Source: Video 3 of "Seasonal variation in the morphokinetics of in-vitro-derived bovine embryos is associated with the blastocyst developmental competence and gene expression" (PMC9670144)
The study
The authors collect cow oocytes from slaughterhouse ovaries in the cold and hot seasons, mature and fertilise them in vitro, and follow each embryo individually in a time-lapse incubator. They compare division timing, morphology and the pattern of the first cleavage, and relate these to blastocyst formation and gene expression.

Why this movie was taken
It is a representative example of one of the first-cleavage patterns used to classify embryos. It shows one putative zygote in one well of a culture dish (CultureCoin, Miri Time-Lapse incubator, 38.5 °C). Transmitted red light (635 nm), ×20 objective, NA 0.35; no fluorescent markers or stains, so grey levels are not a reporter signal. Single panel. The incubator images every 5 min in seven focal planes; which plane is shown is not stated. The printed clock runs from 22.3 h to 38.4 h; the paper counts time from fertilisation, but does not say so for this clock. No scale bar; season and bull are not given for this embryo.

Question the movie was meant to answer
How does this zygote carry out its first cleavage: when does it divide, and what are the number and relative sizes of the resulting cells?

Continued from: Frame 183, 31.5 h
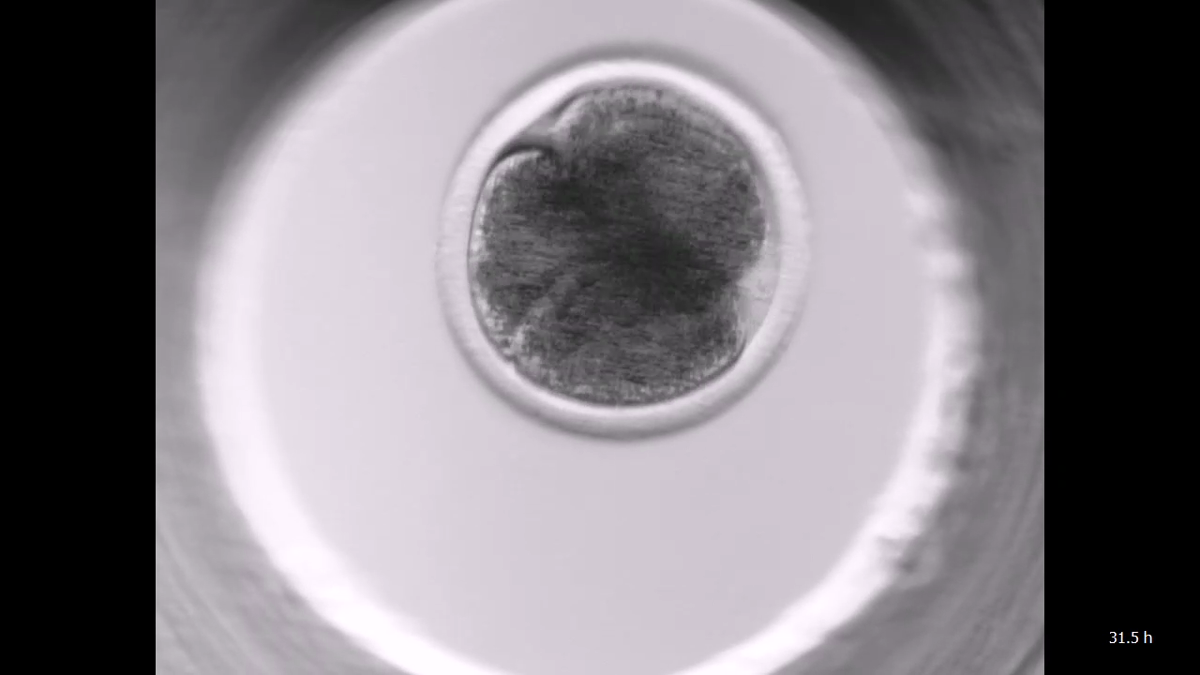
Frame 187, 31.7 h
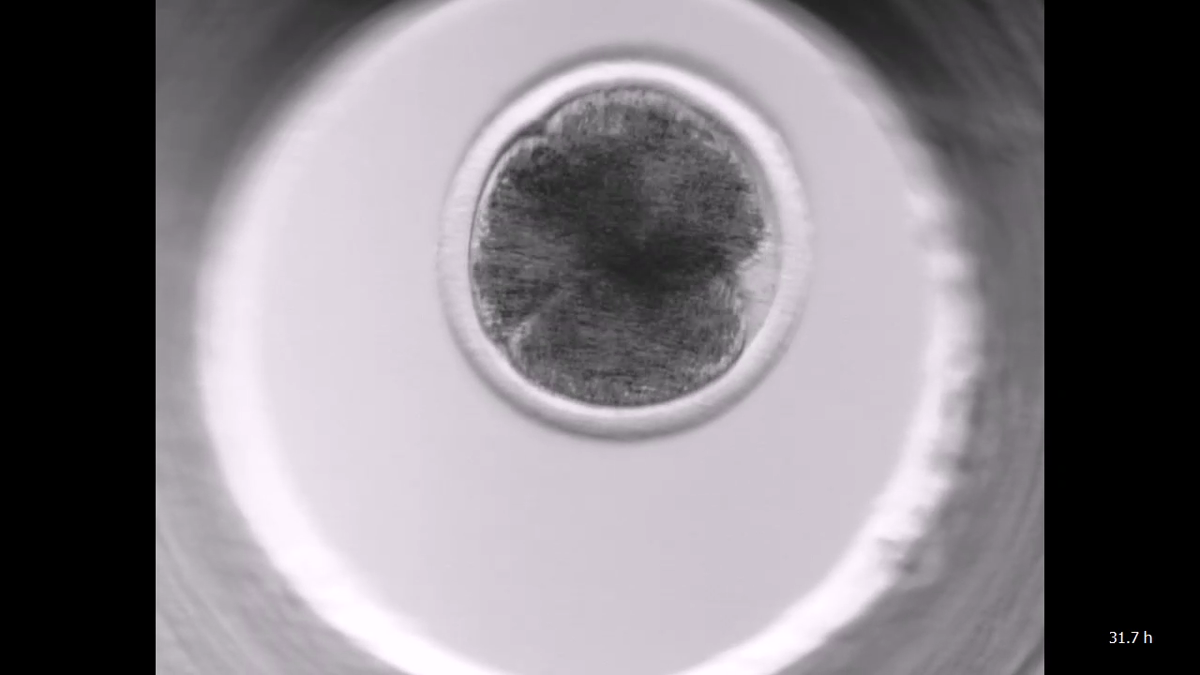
The zygote is still dividing, and the three furrows are now at different stages. The upper notch, a wide wedge at 31.5 h, narrows at 31.6 h and is a shallow cleft by 31.7 h, as the lobes on either side round up against each other. The first furrow did the same earlier, and its pale inward line is now straighter and sharper, which supports closely apposed membranes. The upper cleft may be closing in the same way, but no comparable line runs inward from it, so regression remains possible there. The third notch stays open, and fine creases beside it on the lower lobe could be cortex buckling as the actomyosin band pulls.

The dense cytoplasm now bends at the cell centre, with arms toward the two notches and the pale line approaching from the third side. This Y-shaped layout strengthens the three-cell reading and fits organelles pushed between three asters, although these remain unseen. The lobes are not yet demonstrably separate.

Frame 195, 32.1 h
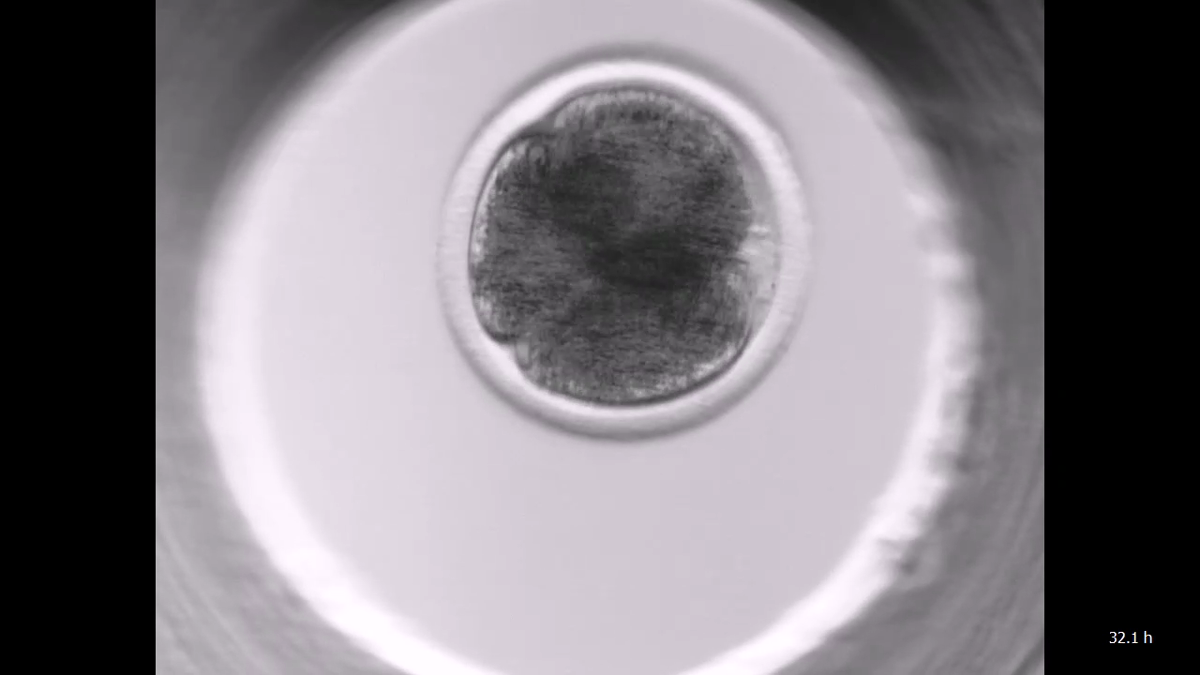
The zygote keeps all three furrow sites over these 24 minutes and moves little further, so ingression is now slow, or is continuing where this plane does not show it. The upper cleft neither seals nor disappears: by 32.1 h it is a shallow step with curled folds of surface just inside the neighbouring lobe, which makes the regression I left open at 31.7 h less likely. Such folds probably form where cortex is drawn in faster than the surface can smooth out.

The first furrow changes most. Its pale inward line is clear at 31.8 h, then blurs and is barely traceable by 32.1 h, while a small clear bulge sits at its mouth and the surface step reopens. The apposed membranes may have tilted out of focus, or that partition may be unstable. Clear material still fills the third notch, possibly blebs or small fragments.

Dense cytoplasm still covers the centre. It could be shared between the lobes or lie in lobes that overlap in depth, so three separate cells remain likely but unproven.

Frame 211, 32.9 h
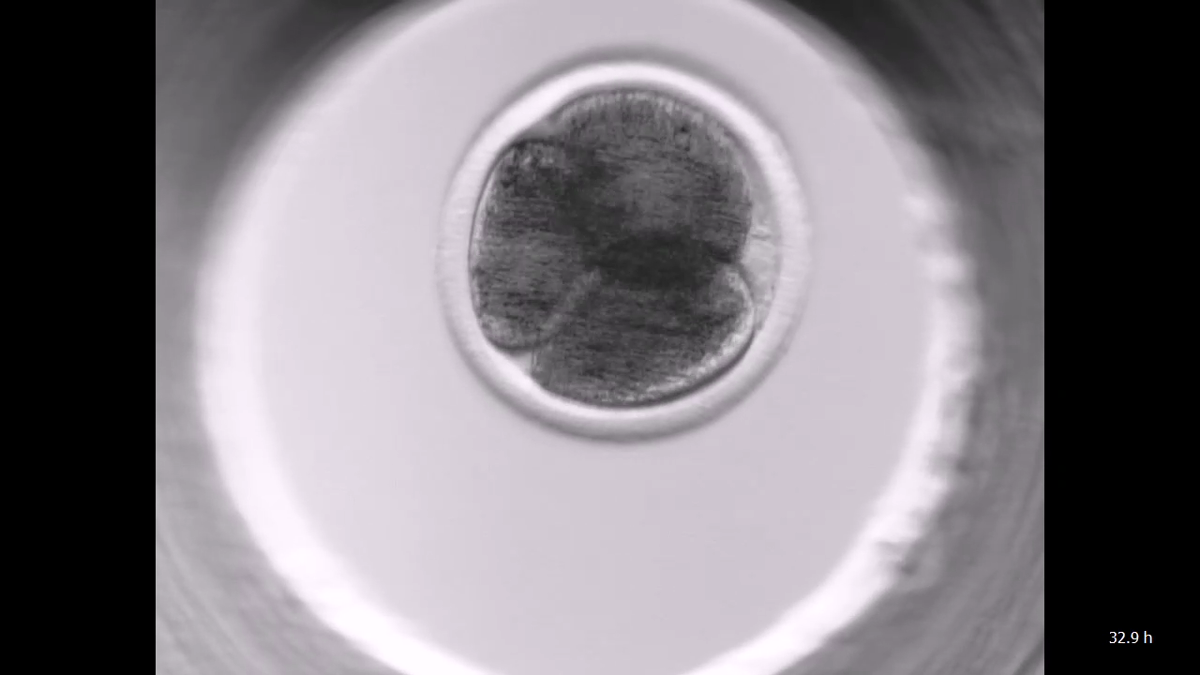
The zygote is now partitioning rather than just notching, and the lower lobe is closest to becoming its own cell. The pale inward line of the first furrow returns by 32.2–32.3 h and then persists to the dense centre, so its blurring at 32.1 h was probably a tilt or focus change, not an unstable partition. At its mouth, the left lobe rounds up and leaves a small clear gap.

At the third notch, the lower lobe gains a smooth, curved shoulder, distinct by 32.7–32.9 h. From about 32.3 h the dense central cytoplasm also shrinks to a sharper, lens-shaped patch between the upper and lower lobes. A lens with curved edges is what two rounded cells give where they overlap in depth, so overlap probably contributes as well as clustered organelles. The lower lobe is thus bounded from two sides. The folds at the upper cleft begin to smooth out as the left lobe's end becomes rounder, fitting cortex that relaxes once the fastest ingression is over.

Between the left and upper lobes, dark cytoplasm still hides any membrane. Three blastomeres are now more likely, the left one looking smallest, but that last boundary remains unproven.

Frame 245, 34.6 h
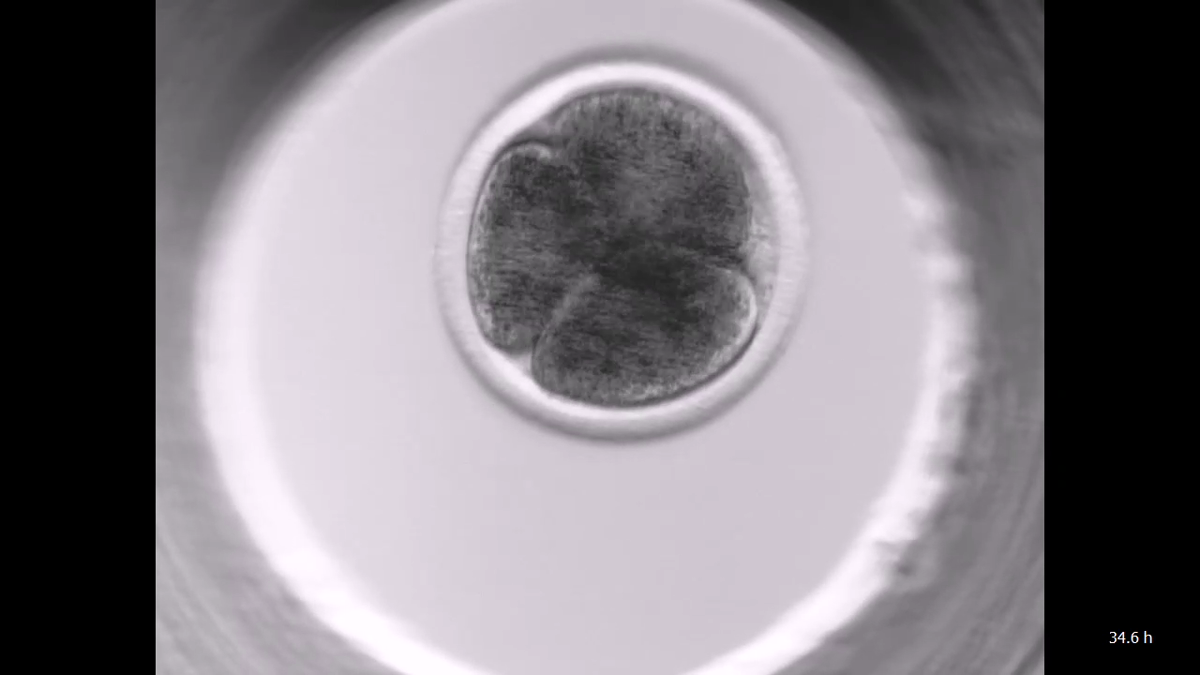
The embryo is consolidating three blastomeres, with surfaces rounding and contacts sharpening rather than new furrows forming. The left lobe's upper end becomes a smooth dome from about 33.7 h, and by 34.6 h the cleft beside it is a clear, hooked fold. Cortical tension probably rounds each lobe as the dividing cortex settles, so regression there is now unlikely. The partition between the left and lower lobes persists throughout.

The missing boundary also emerges. From about 33.6 h a faint, curved pale line recurs at the same place in successive images, running from the upper cleft toward the centre, where it approaches the first furrow's partition. It is probably the apposed left and upper membranes. From about 34.0 h a fine boundary also runs inward from the third notch, above the dense central patch, marking the upper–lower contact and placing the patch in the lower lobe or where the lobes overlap.

That patch shrinks by about a quarter between 32.9 and 34.2 h, then holds its size, and its core stays as dark throughout, so its organelles are not visibly dispersing. Three cells are now strongly favoured, the upper and lower ones of similar size and the left one smaller, although nuclei remain invisible.

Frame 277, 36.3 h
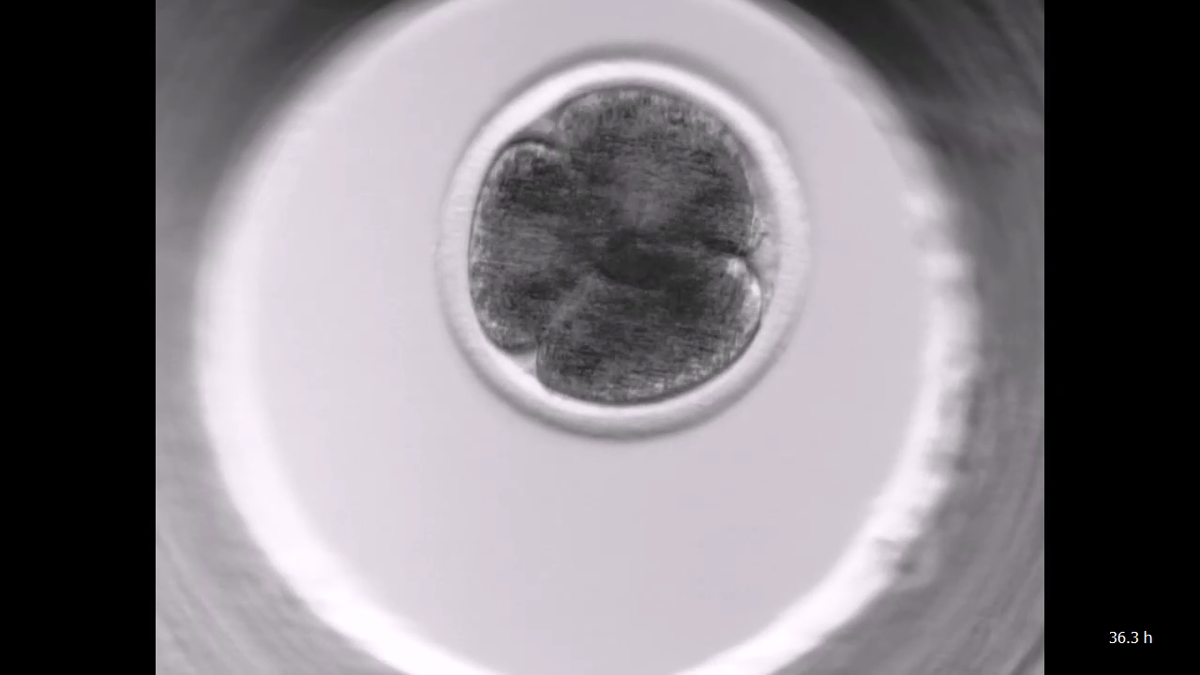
The embryo holds its three-lobed form, with no new furrow and none of the existing ones lost. Three clefts lasting nearly five hours after they opened make regression unlikely, and the blastomeres have probably entered the interphase of their second cycle. All three contacts now hold together as one Y: the pale left–lower partition, the faint pale left–upper line, and an upper–lower line that darkens from about 35.6 h and follows the domed top of the lower blastomere.

Their interiors settle too. The upper blastomere keeps a pale central zone, clearer from about 35.7 h, and the left one has a fainter pale band. Lipid and organelles may be excluded there around re-forming nuclei or microtubule asters, but no nuclear edge is visible. The dense central patch keeps its size and darkness and has curved edges above and below. It is most likely the overlap of the upper and lower blastomeres, darkened by clustered organelles, though a small fragment underneath is not excluded.

At the left blastomere's upper end, a rounded bulge sharpens at 34.9–35.2 h and fades by 35.5 h, probably transient cortical blebbing or a fold passing through focus.

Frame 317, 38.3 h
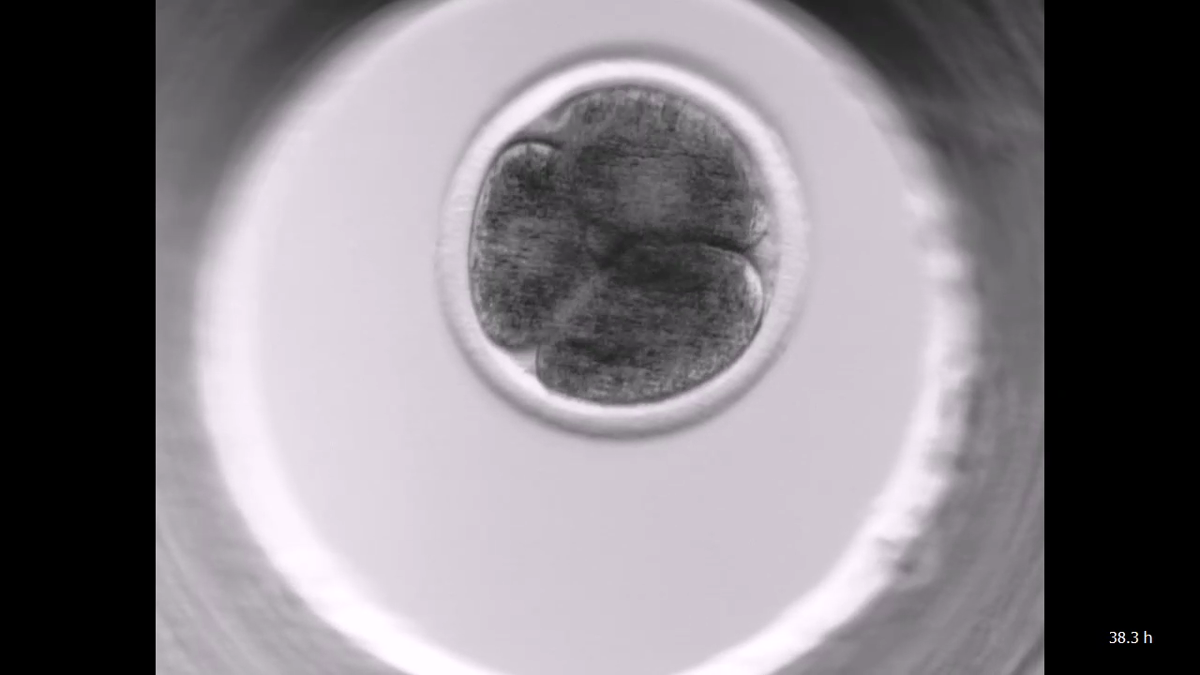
The embryo stays divided into three blastomeres, and its upper–lower contact becomes clearer still. The dark line from the third notch strengthens, and by 38.3 h it follows the smooth, domed top of the lower blastomere almost to the centre. The dense patch just beneath it keeps its size and darkness, as expected if the upper and lower cells keep overlapping there. A hidden fragment remains possible, and a small rounded outline where the three cells meet at 38.3 h could be a fold or a tiny fragment.

The upper blastomere's pale zone becomes rounder and more central, with a fainter one persisting in the left cell. Interphase microtubules may hold lipid and organelles around re-formed nuclei, but no envelope is visible, and blastomeres without a nucleus are common after such divisions in cattle (PMC9528162).

No second-cycle furrow appears. The evidence favours direct cleavage into three cells, beginning at about 30.8 h. In this plane the upper and lower cells each take a little over a third of the embryo's area and the left about a quarter. The left–upper boundary can still be followed as a faint line across most of its length; a tripolar spindle remains a guess.

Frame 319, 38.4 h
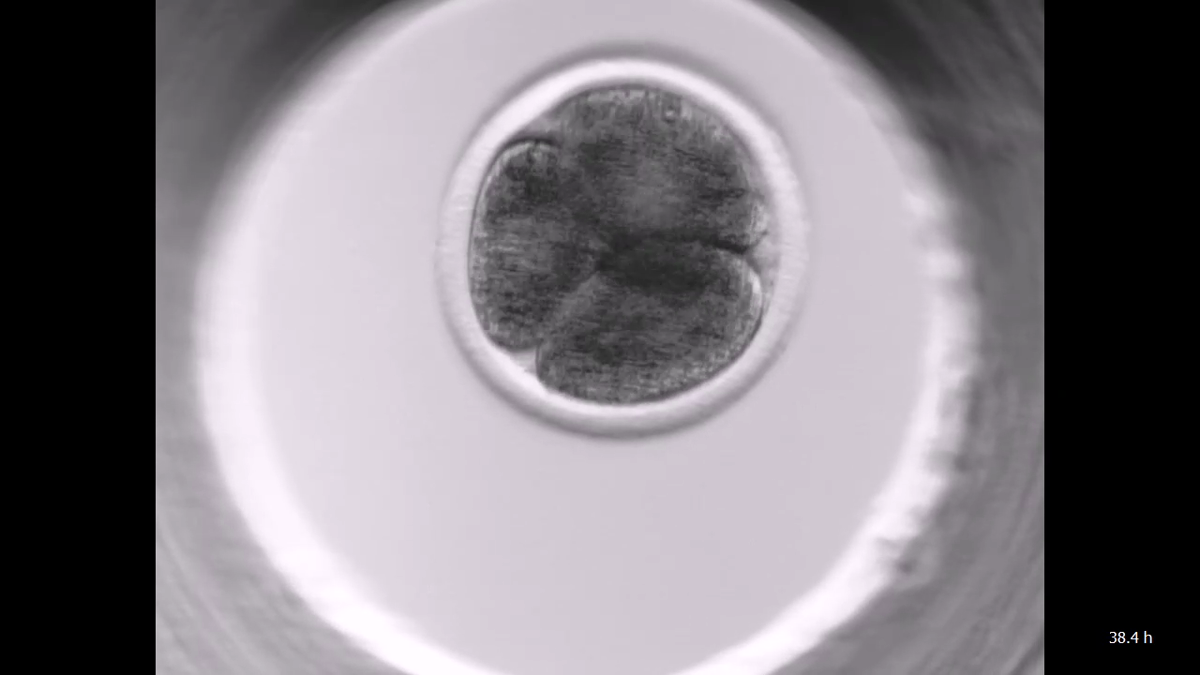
The embryo does not visibly advance in these last few minutes: all three blastomeres and their clefts stay in place, and no second-cycle furrow appears. About 7.6 hours after the first notch, the cells are probably still in interphase; an embryo from the same study that first cleaved into two divided again only after about 9 hours.

The dense lens at the top of the lower blastomere is unchanged in size and darkness, and the contact line above it remains, clearest near the third notch. Overlap of the upper and lower cells is its likeliest cause, without ruling out a hidden fragment. A tiny ring-like body near the upper cell's margin, present for hours, is probably a vesicle or droplet.

The movie therefore ends with a probable direct cleavage into three cells, the upper and lower ones similar in this plane and the left one smaller. Extra spindle poles would explain it, as would parental spindles that failed to align, both described in cow zygotes (PMC9528162). Neither the spindles, the nuclei nor how chromosomes were shared can be seen.

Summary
Maternal stores drive a bovine zygote's first division: microtubule spindles separate the chromosomes and cortical actomyosin partitions the cytoplasm, while the zona keeps the daughters together. None of that machinery is visible here, so I infer it from changes in shape and organelle distribution.

The zygote stayed a single cell from 22.3 h until 30.7 h. Its cortex flattened from about 23.3 h as its cross-section shrank by about 3%, and by 27.4 h lipid- and organelle-rich cytoplasm had drawn out into an oblique belt between two paler regions. A first notch appeared at 30.8 h and was deep by 30.9 h, a second opened at 31.2–31.3 h and a third by 31.4 h. The first nearly closed at the surface, yet a pale partition then ran inward from it. By 32.9 h three lobes were evident. They rounded up and their contacts sharpened through 38.3 h, with no lasting regression and no second-cycle furrow by 38.4 h. The blastomeres were probably then in interphase.

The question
The movie answers this largely. Furrowing becomes visible at 30.8 h on the printed clock, and all three sites are active by 31.5 h. The zygote most likely cleaves directly into three blastomeres. In this plane the upper and lower ones are similar, each a little over a third of the area, and the left is smaller, about a quarter. The frames at 31.3 and 31.5 h show the multiple furrows; those at 32.9, 34.6 and 38.3–38.4 h show the lasting three-part form. The left–upper boundary is faint in any one image, but the same curved line recurs from about 33.6 h, completing a Y of contacts. I cannot exclude a hidden fragment or measure volumes from one plane. Fertilisation and the spindle arrangement remain unproven.

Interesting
The cytoplasm's layout seems to foreshadow division. The upper pale region of 27.4 h roughly matches the upper blastomere's pale zone, while the first furrow's partition crosses the lower pale region. The cell sizes do not suit one intact half and one split half, because the upper cell is no larger than the lower. A tripolar spindle or unaligned parental spindles could place three furrows; in cow zygotes both are described, and multipolar divisions often missegregate whole parental genomes (PMC9528162, PMC8563290). Confidence is low; live tubulin and chromatin imaging across many zygotes would test it.

The furrows start 10–30 minutes apart, and the first nearly seals at the surface before its partition is seen. Separately timed contractile zones could cause this. I am fairly sure of the sequence, less of the mechanism; three-dimensional imaging of membrane, active RhoA and myosin would test it.

A dense, lens-shaped patch persists at the upper–lower contact, unchanged in size and darkness from about 34.2 h. A similar lens appears in a companion embryo where blastomeres overlap in depth, so overlap is its likeliest cause, with clustered organelles or a hidden fragment less likely alternatives. All seven focal planes, then DNA and membrane staining, should decide.

